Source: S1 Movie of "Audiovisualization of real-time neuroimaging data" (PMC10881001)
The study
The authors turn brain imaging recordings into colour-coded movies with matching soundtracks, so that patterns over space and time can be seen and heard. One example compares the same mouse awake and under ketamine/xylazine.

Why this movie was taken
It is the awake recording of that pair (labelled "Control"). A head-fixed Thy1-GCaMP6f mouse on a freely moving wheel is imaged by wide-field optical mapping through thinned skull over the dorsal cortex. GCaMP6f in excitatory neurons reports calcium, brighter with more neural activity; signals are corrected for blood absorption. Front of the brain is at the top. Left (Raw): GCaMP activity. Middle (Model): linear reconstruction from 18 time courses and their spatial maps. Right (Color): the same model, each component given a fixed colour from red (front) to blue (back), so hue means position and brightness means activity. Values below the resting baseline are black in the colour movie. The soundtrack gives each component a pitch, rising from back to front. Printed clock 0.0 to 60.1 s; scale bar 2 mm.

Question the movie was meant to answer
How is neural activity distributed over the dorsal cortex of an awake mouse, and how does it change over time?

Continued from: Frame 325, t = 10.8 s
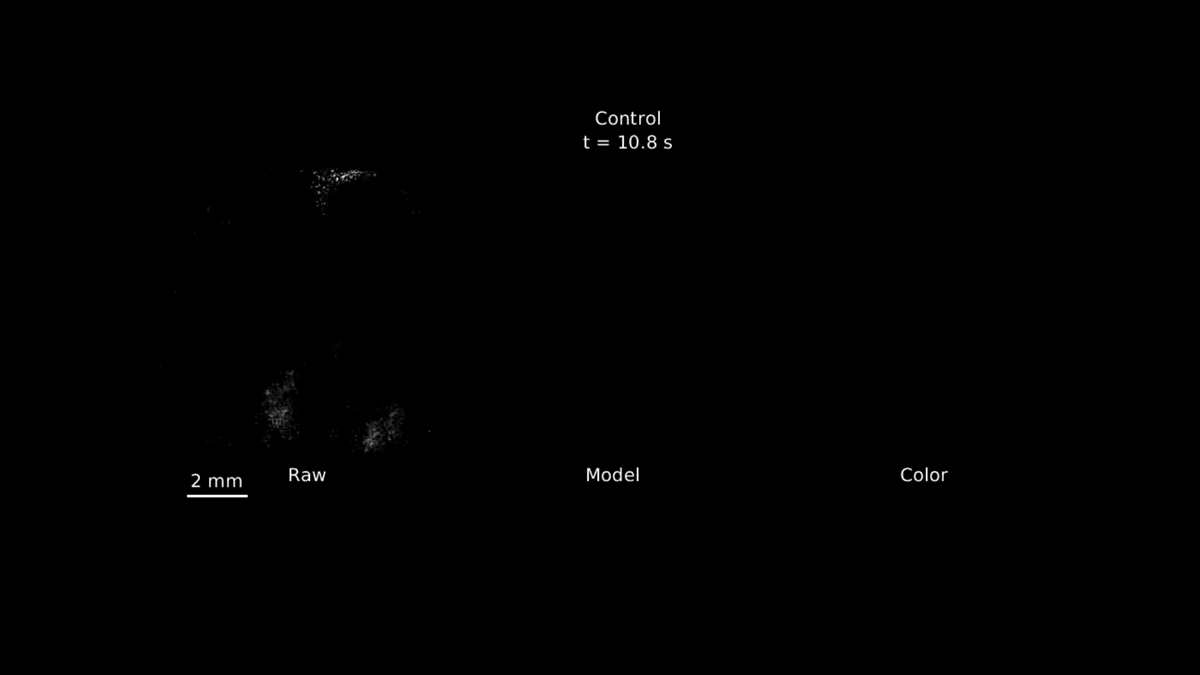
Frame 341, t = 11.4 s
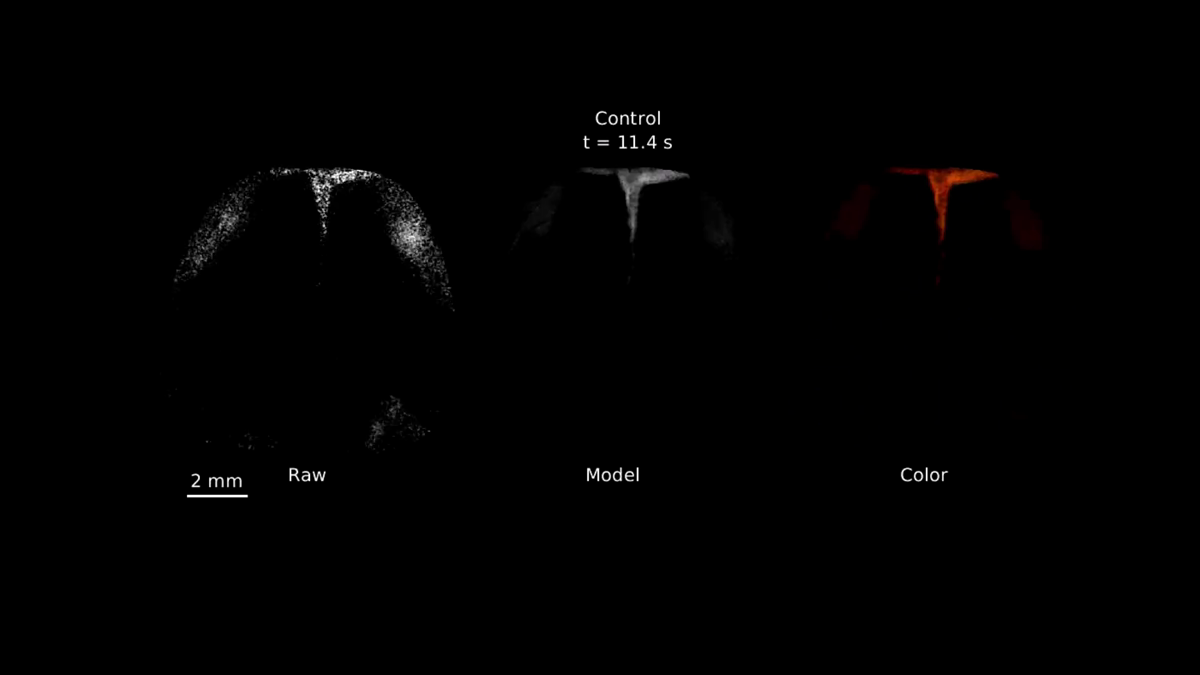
The cortex leaves its low-activity state through lateral frontal and face areas, while the rest of the dorsal cortex stays below baseline. Between 11.2 and 11.4 s both anterolateral bands rise together, peaking about 3 mm from the midline, with one hemisphere stronger. The quick bilateral rise resembles the earlier frontal state and fits shared motor or arousal drive, callosal coupling or a spontaneous frontal fluctuation, since behaviour is not shown.

The signal at the frontal edge strengthens through the lull and now forms a narrow wedge running back along the midline, which the model also captures. Its shape follows the large surface veins, and the same structure stands out in the anaesthetised recording of this mouse when the cortex is otherwise dark. Incompletely corrected blood signal or motion is therefore likelier than medial frontal firing.

One medial visual patch fades by 11.1 s. The opposite one brightens slightly at 11.0 s, nearly vanishes by 11.2 s, then weakly returns, so leftover calcium alone cannot explain it; weak renewed firing is possible.

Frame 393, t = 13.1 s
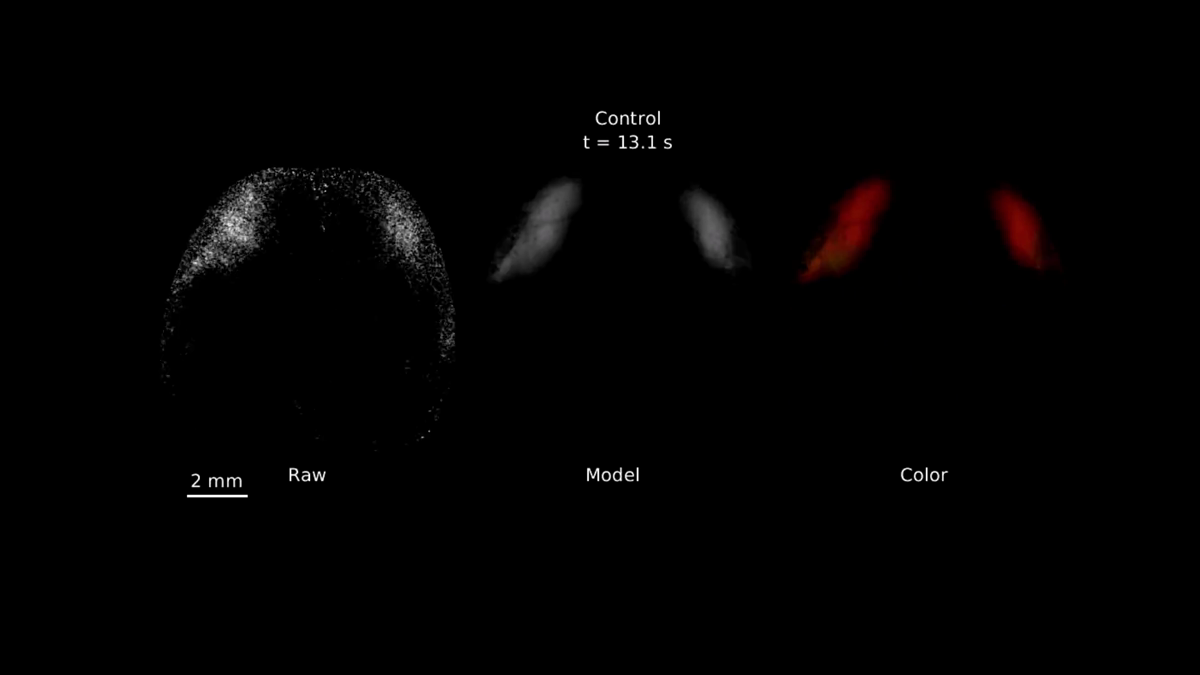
Anterolateral frontal cortex keeps re-engaging on both sides, in repeated pulses, while medial and posterior cortex stays mostly quiet. The rise at 11.4 s collapsed by 11.6 s, when a focus in one hemisphere was active about 1–1.5 mm from the midline, probably parietal association or retrosplenial cortex. The model largely misses this focus.

By 11.9 s both frontal bands fired strongly with lateral face somatosensory cortex, and activity on one side reached back into probable barrel cortex. The bands weakened by 12.3–12.4 s, strengthened by 12.6 s and are moderately active at 13.1 s. The stronger side switches, but the two sides rise and fall together, so a shared input or callosal coupling probably sets the timing, with sensory feedback or local excitability biasing each side. In other awake mice, anterolateral frontal activity fluctuates most strongly at rest and quietens during running (PMC10592480). Resting-state frontal fluctuation therefore fits at least as well as orofacial movement.

The midline wedge persists through the frontal lulls, then nearly disappears between 12.6 and 12.8 s while the bands stay active. Its independence, with its vein-like shape, favours residual blood signal or motion, though separate medial frontal firing remains possible.

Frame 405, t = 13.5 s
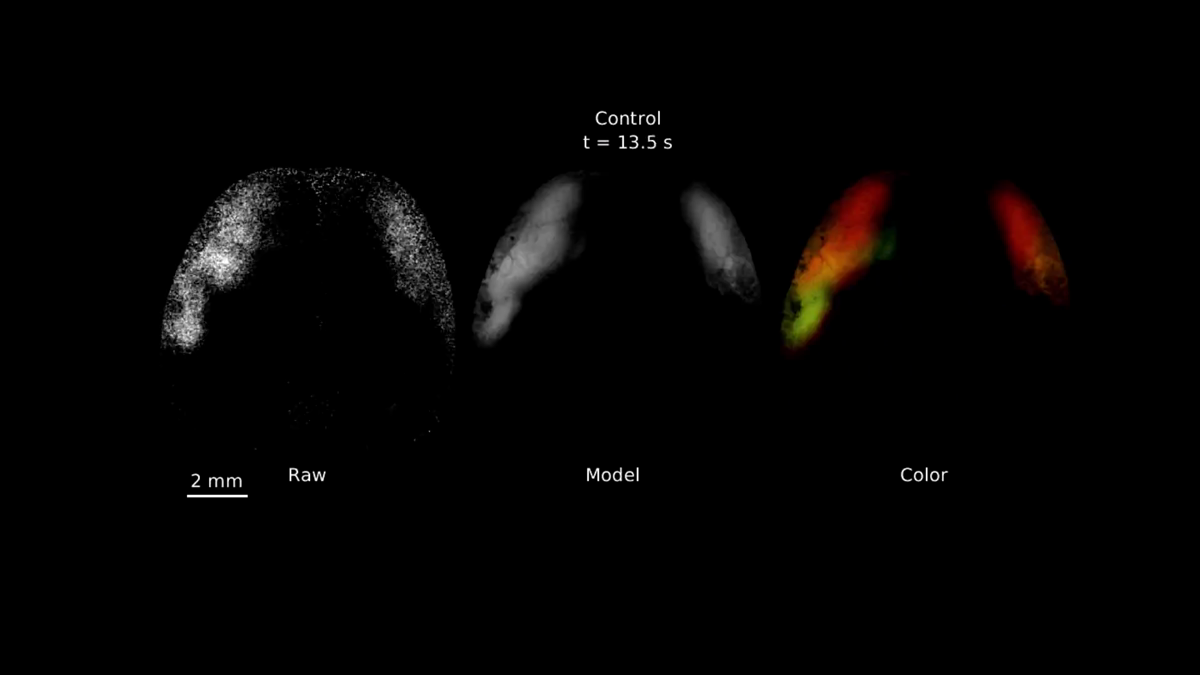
Anterolateral frontal cortex shuts down on both sides by 13.2–13.4 s, then fires again by 13.5 s, this time with whisker sensory cortex in one hemisphere. The shared drop and return continue the frontal pulsing and again fit a common input, whether motor, arousal-related or spontaneous.

As the frontal bands fade, probable barrel cortex, just over 4 mm from the midline, emerges weakly in one hemisphere, with still fainter activity opposite. It is active again at 13.4 s, below what the model captures, so barrel firing precedes the frontal return. By 13.5 s it is strong and continuous with face somatosensory cortex in front, while the opposite barrel cortex stays weak.

A faint spot about 1.7 mm from the midline, possibly whisker motor cortex, joins on the same side and shares the barrel component's hue. GCaMP is weakly raised there and not at the mirror site, so this gives modest support for their coupling. One-sided whisker input during a bilateral face movement could explain this, or barrel firing could help recruit frontal areas. A spontaneous burst remains possible. Medial and posterior cortex stay mostly below baseline.

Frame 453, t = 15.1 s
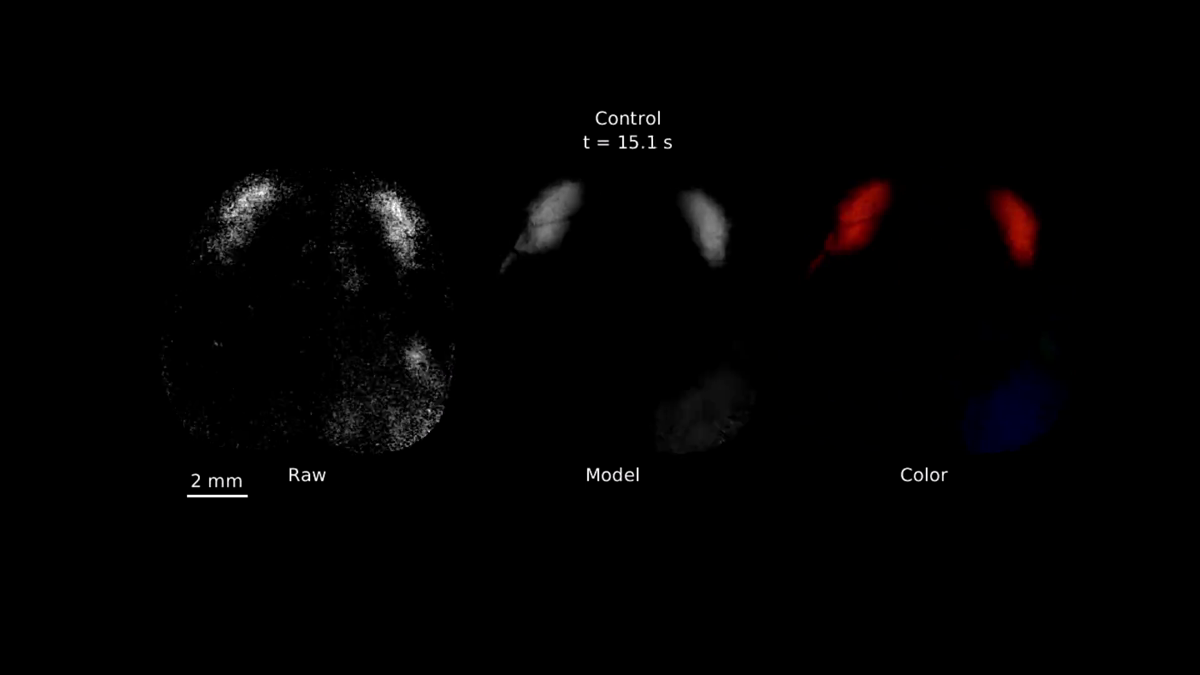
Activity spreads from frontal and face areas into posterior cortex, then withdraws, while frontal cortex keeps pulsing. By 13.8 s the barrel burst has faded and both anterolateral frontal bands are strong. At 13.9–14.0 s they merge with lateral somatosensory cortex as a focus about 3.6 mm from the midline, probably posterior barrel or association cortex, fires on the burst side. By 14.2–14.3 s a spot of probable whisker motor cortex on that side stands out above its surroundings and above its counterpart.

By 14.3 s frontal activity has dropped. The opposite lateral parietal focus then becomes dominant and peaks at 14.8 s, when medial parietal cortex also clearly joins on both sides, with weaker retrosplenial and visual activity. Frontal cortex fires again at 14.4–14.6 s, is off at 14.8 s and returns by 15.0–15.1 s, when only weak visual and lateral parietal activity remains in one hemisphere.

Frontal pulses therefore occur both with and without posterior activity, suggesting partly separate drives: perhaps orofacial movement or resting frontal fluctuation in front, and body movement or arousal, with sensory feedback, behind. A spontaneous front-to-back wave could also explain the spread.

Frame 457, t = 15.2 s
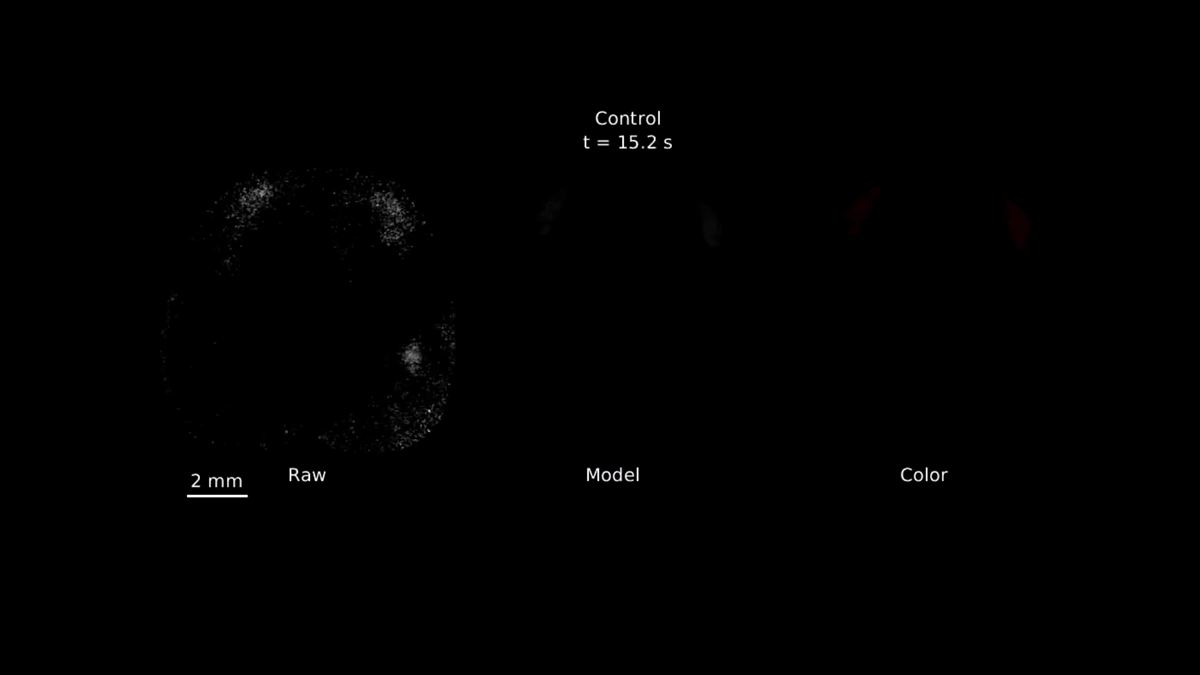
Excitatory firing drops in frontal and posterior cortex at nearly the same time, returning the dorsal cortex to the shared low-activity state. Within about 0.1 s both anterolateral frontal bands shrink to weak remnants, and one loses its tail toward face somatosensory cortex. The paired fall ends another frontal pulse and fits withdrawal of a common orofacial motor or arousal drive. Because the drop is about as fast as GCaMP6f decays, the remnants may be calcium still being cleared.

Visual activity also thins, first medially, leaving a posterolateral fringe where edge noise matters more. The compact lateral parietal focus in that hemisphere, about 3.5 mm from the midline, fades less than the frontal bands and keeps its position. Posterior barrel or association neurons there may still be firing through local recurrent excitation or one-sided whisker input, although slower calcium clearance is possible. The model omits this focus, so its components again miss local activity.

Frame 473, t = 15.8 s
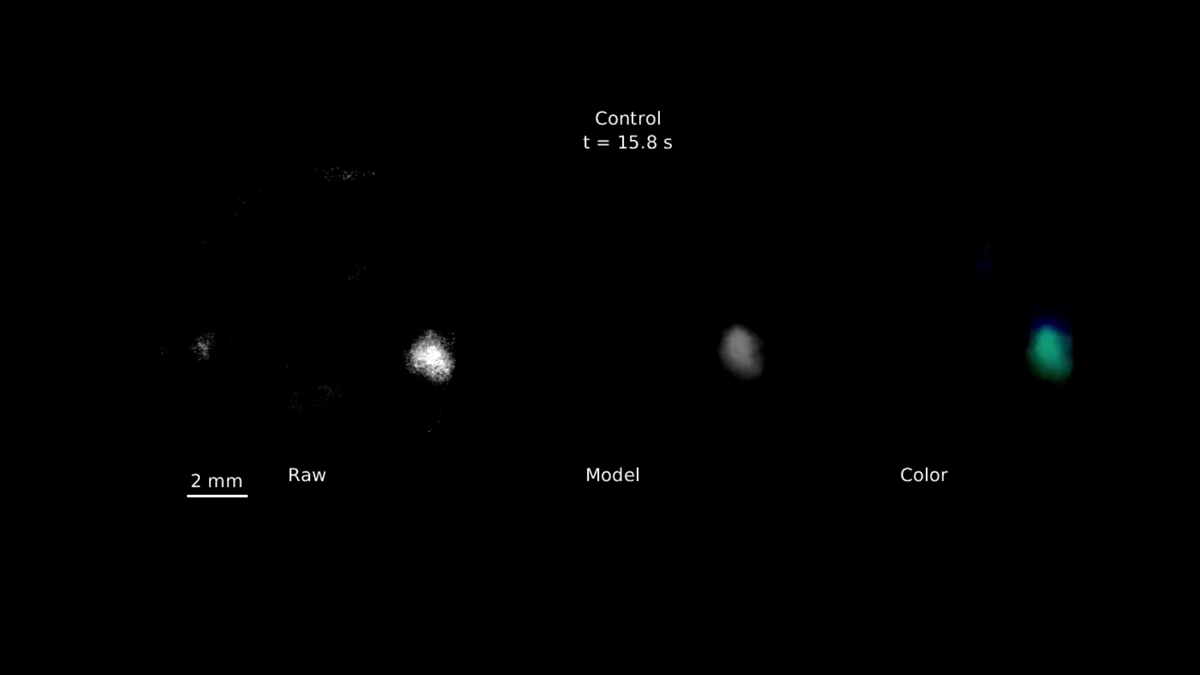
A second one-sided whisker-cortex burst breaks a widespread lull, much as at 7.1 s. First, by 15.4 s, one anterolateral frontal band recovers slightly and extends toward face somatosensory cortex while its partner shrinks, so renewed firing contributed there, not only leftover calcium. Both bands are gone by 15.5 s. At 15.6 s only faint activity appears, mainly in that same hemisphere, in visual cortex and a patch about 2.4 mm from the midline, probably limb somatosensory cortex.

Within the next 0.2 s, probable barrel cortex in the other hemisphere, about 4 mm from the midline, fires strongly and its counterpart weakly. It lies some 0.7 mm lateral to the focus at 15.2 s, which had vanished by 15.4 s, so this is new recruitment rather than sustained firing. The colour model hints at a whisker motor spot, but GCaMP there stays at baseline, so a strong barrel burst can occur here without detectable motor cortex activity.

Opposite-side whisker input through thalamus, with weak callosal drive to the partner, fits; a spontaneous burst remains possible. Frontal cortex stays nearly silent, so barrel firing needs no concurrent frontal pulse.

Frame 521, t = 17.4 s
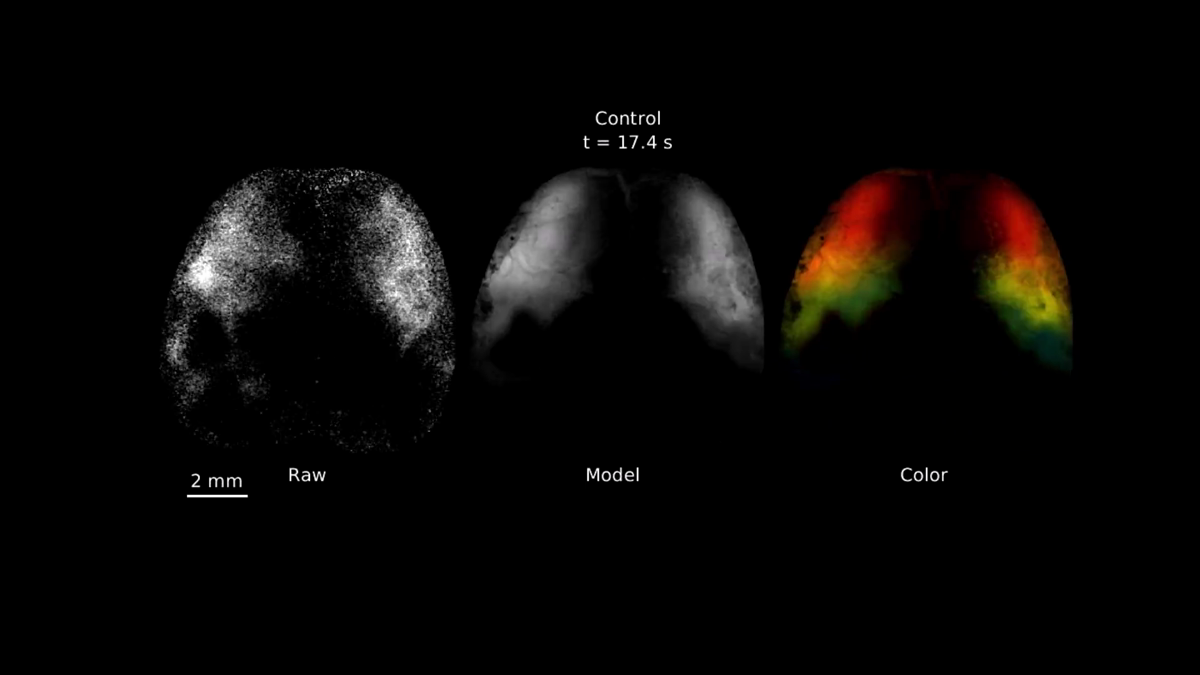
The cortex passes from the one-sided barrel burst through limb and face sensory activation, then alternating whisker-cortex bursts, into another bilateral frontal state. The first burst has gone by 16.0 s, leaving weak posterior medial activity the model misses. By 16.3 s firing is widespread but patchy, and by 16.6 s it is concentrated in an oblique band of lateral somatosensory cortex on both sides, with frontal cortex silent. A limb movement or postural shift, with sensory feedback, could drive this.

The band weakens by 16.8 s, when one barrel cortex and medial frontal cortex on that side remain active. At 17.0 s both barrel cortices fire and the opposite one is briefly much the stronger. By 17.1 s dominance has switched back to the first side, whose strong focus is joined by a spot about 1.5 mm from the midline, probably whisker motor cortex. The spot appears only on the burst side and is clear in the GCaMP signal, again supporting their coupling. Successive whisker input or callosal exchange could explain the switch.

By 17.4 s that burst has largely faded, and both anterolateral frontal bands fire with face somatosensory cortex. A whisk leading into orofacial movement would fit, as would spontaneous switching between networks.

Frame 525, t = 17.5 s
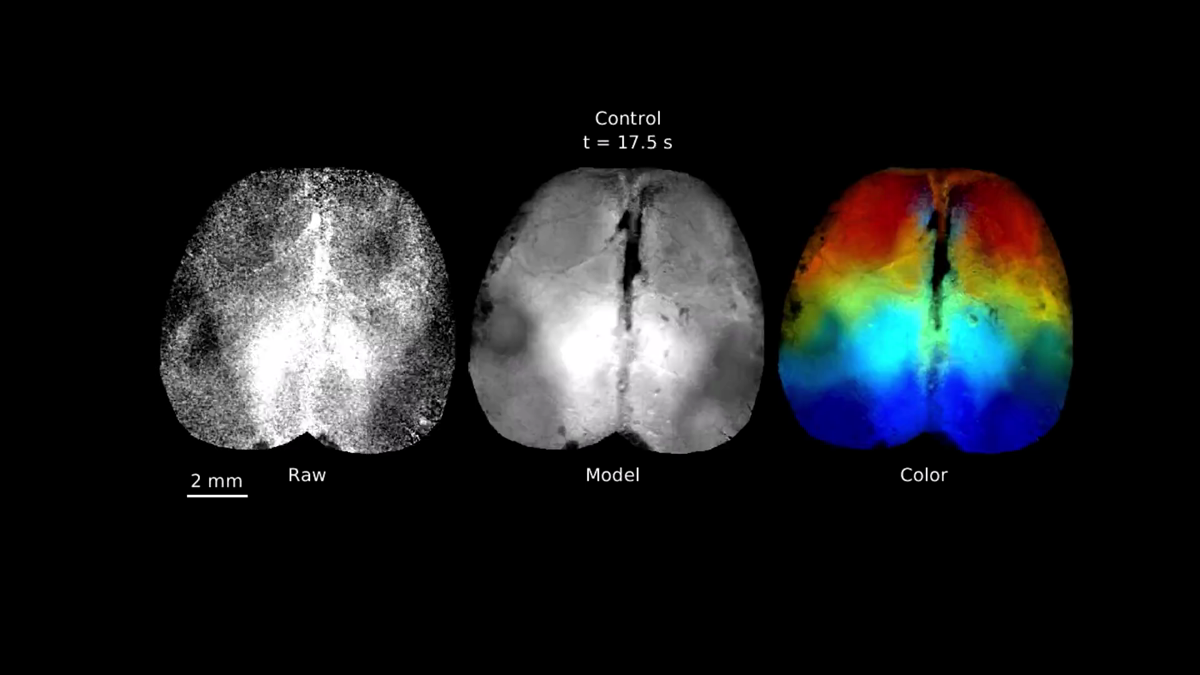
Excitatory firing rises across nearly the whole dorsal cortex within about 0.1 s, and its peak moves from frontal and face areas to medial parietal cortex. Both medial parietal areas, about 1.3 mm from the midline and probably hindlimb and trunk somatosensory, go from below baseline to the most active, one side stronger, joined by retrosplenial and visual cortex. As at 10.0 s, the hindlimb and visual pattern fits the start of running or a postural shift, but now anterolateral frontal cortex stays active too. Barrel cortex is relatively dim, so the drive is uneven.

The near-simultaneous, bilateral onset favours shared thalamic or neuromodulatory input over slow lateral spread. A startle or twitch, which in other awake mice briefly activates broad sensory areas (PMC10592480), could account for the wider extent. A spontaneous network event is not excluded, as behaviour is not shown.

Brain motion may add to the signal: vessels stand out sharply, and the raw midline is bright along the large vein where the model has a dark slit. New blood inflow is probably too slow for this jump, and the area-shaped parietal peaks suggest mainly neural activity.

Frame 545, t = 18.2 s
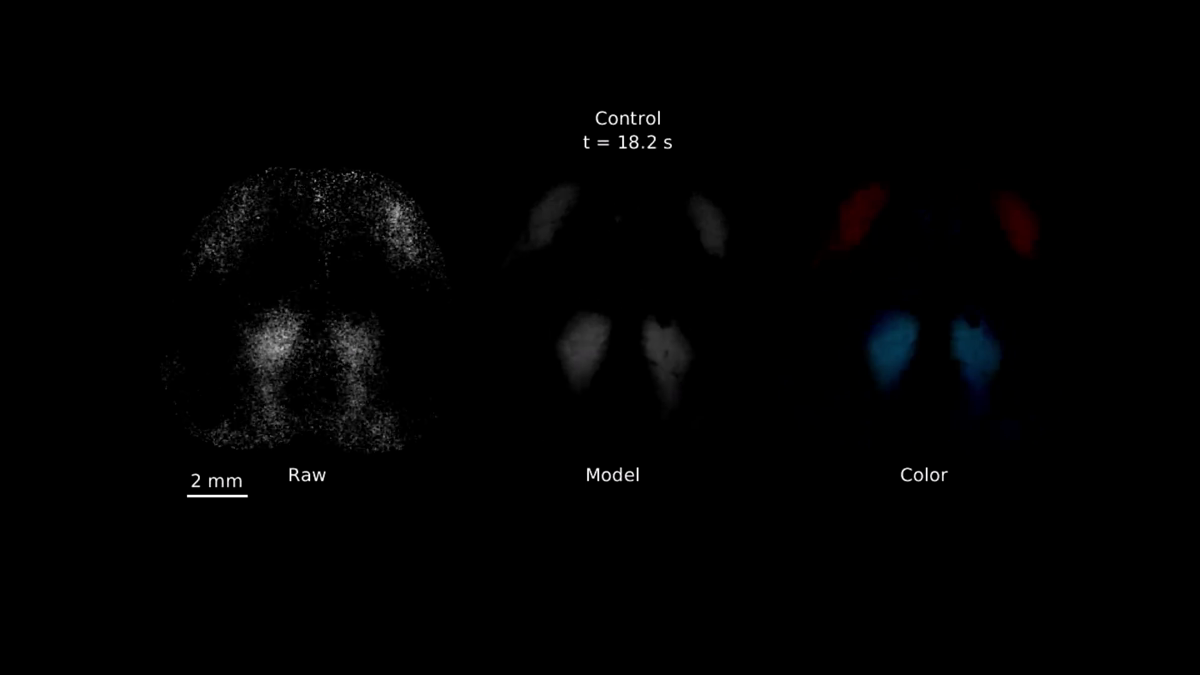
The posterior activation peaks, then contracts in an area-specific order. By 17.6 s medial parietal, retrosplenial and visual cortex are at their strongest on both sides, yet probable barrel cortex has sunk below baseline on both, as it also did at 10.2–10.4 s. Selective inhibition or loss of whisker drive could explain this opposite change, though overcorrection for blood remains possible. By 17.9 s the silence has widened into a band across lateral somatosensory and neighbouring motor cortex, separating frontal from posterior activity.

Medial parietal cortex partly recovers at 18.0 s while frontal and most visual activity keeps fading, so renewed firing, perhaps from hindlimb and trunk feedback, probably sustains it. By 18.2 s it is weak but outlasts most visual activity on both sides, unlike 10.7 s, when one hemisphere's visual cortex lasted longer. Shutdown order therefore follows changing drive rather than fixed calcium clearance. Midline retrosplenial cortex again dims before its flanking strips.

Anterolateral frontal cortex stays weakly active on both sides, consistent with a partly separate drive. These persistent, area-shaped patterns weaken brain motion as the main explanation.

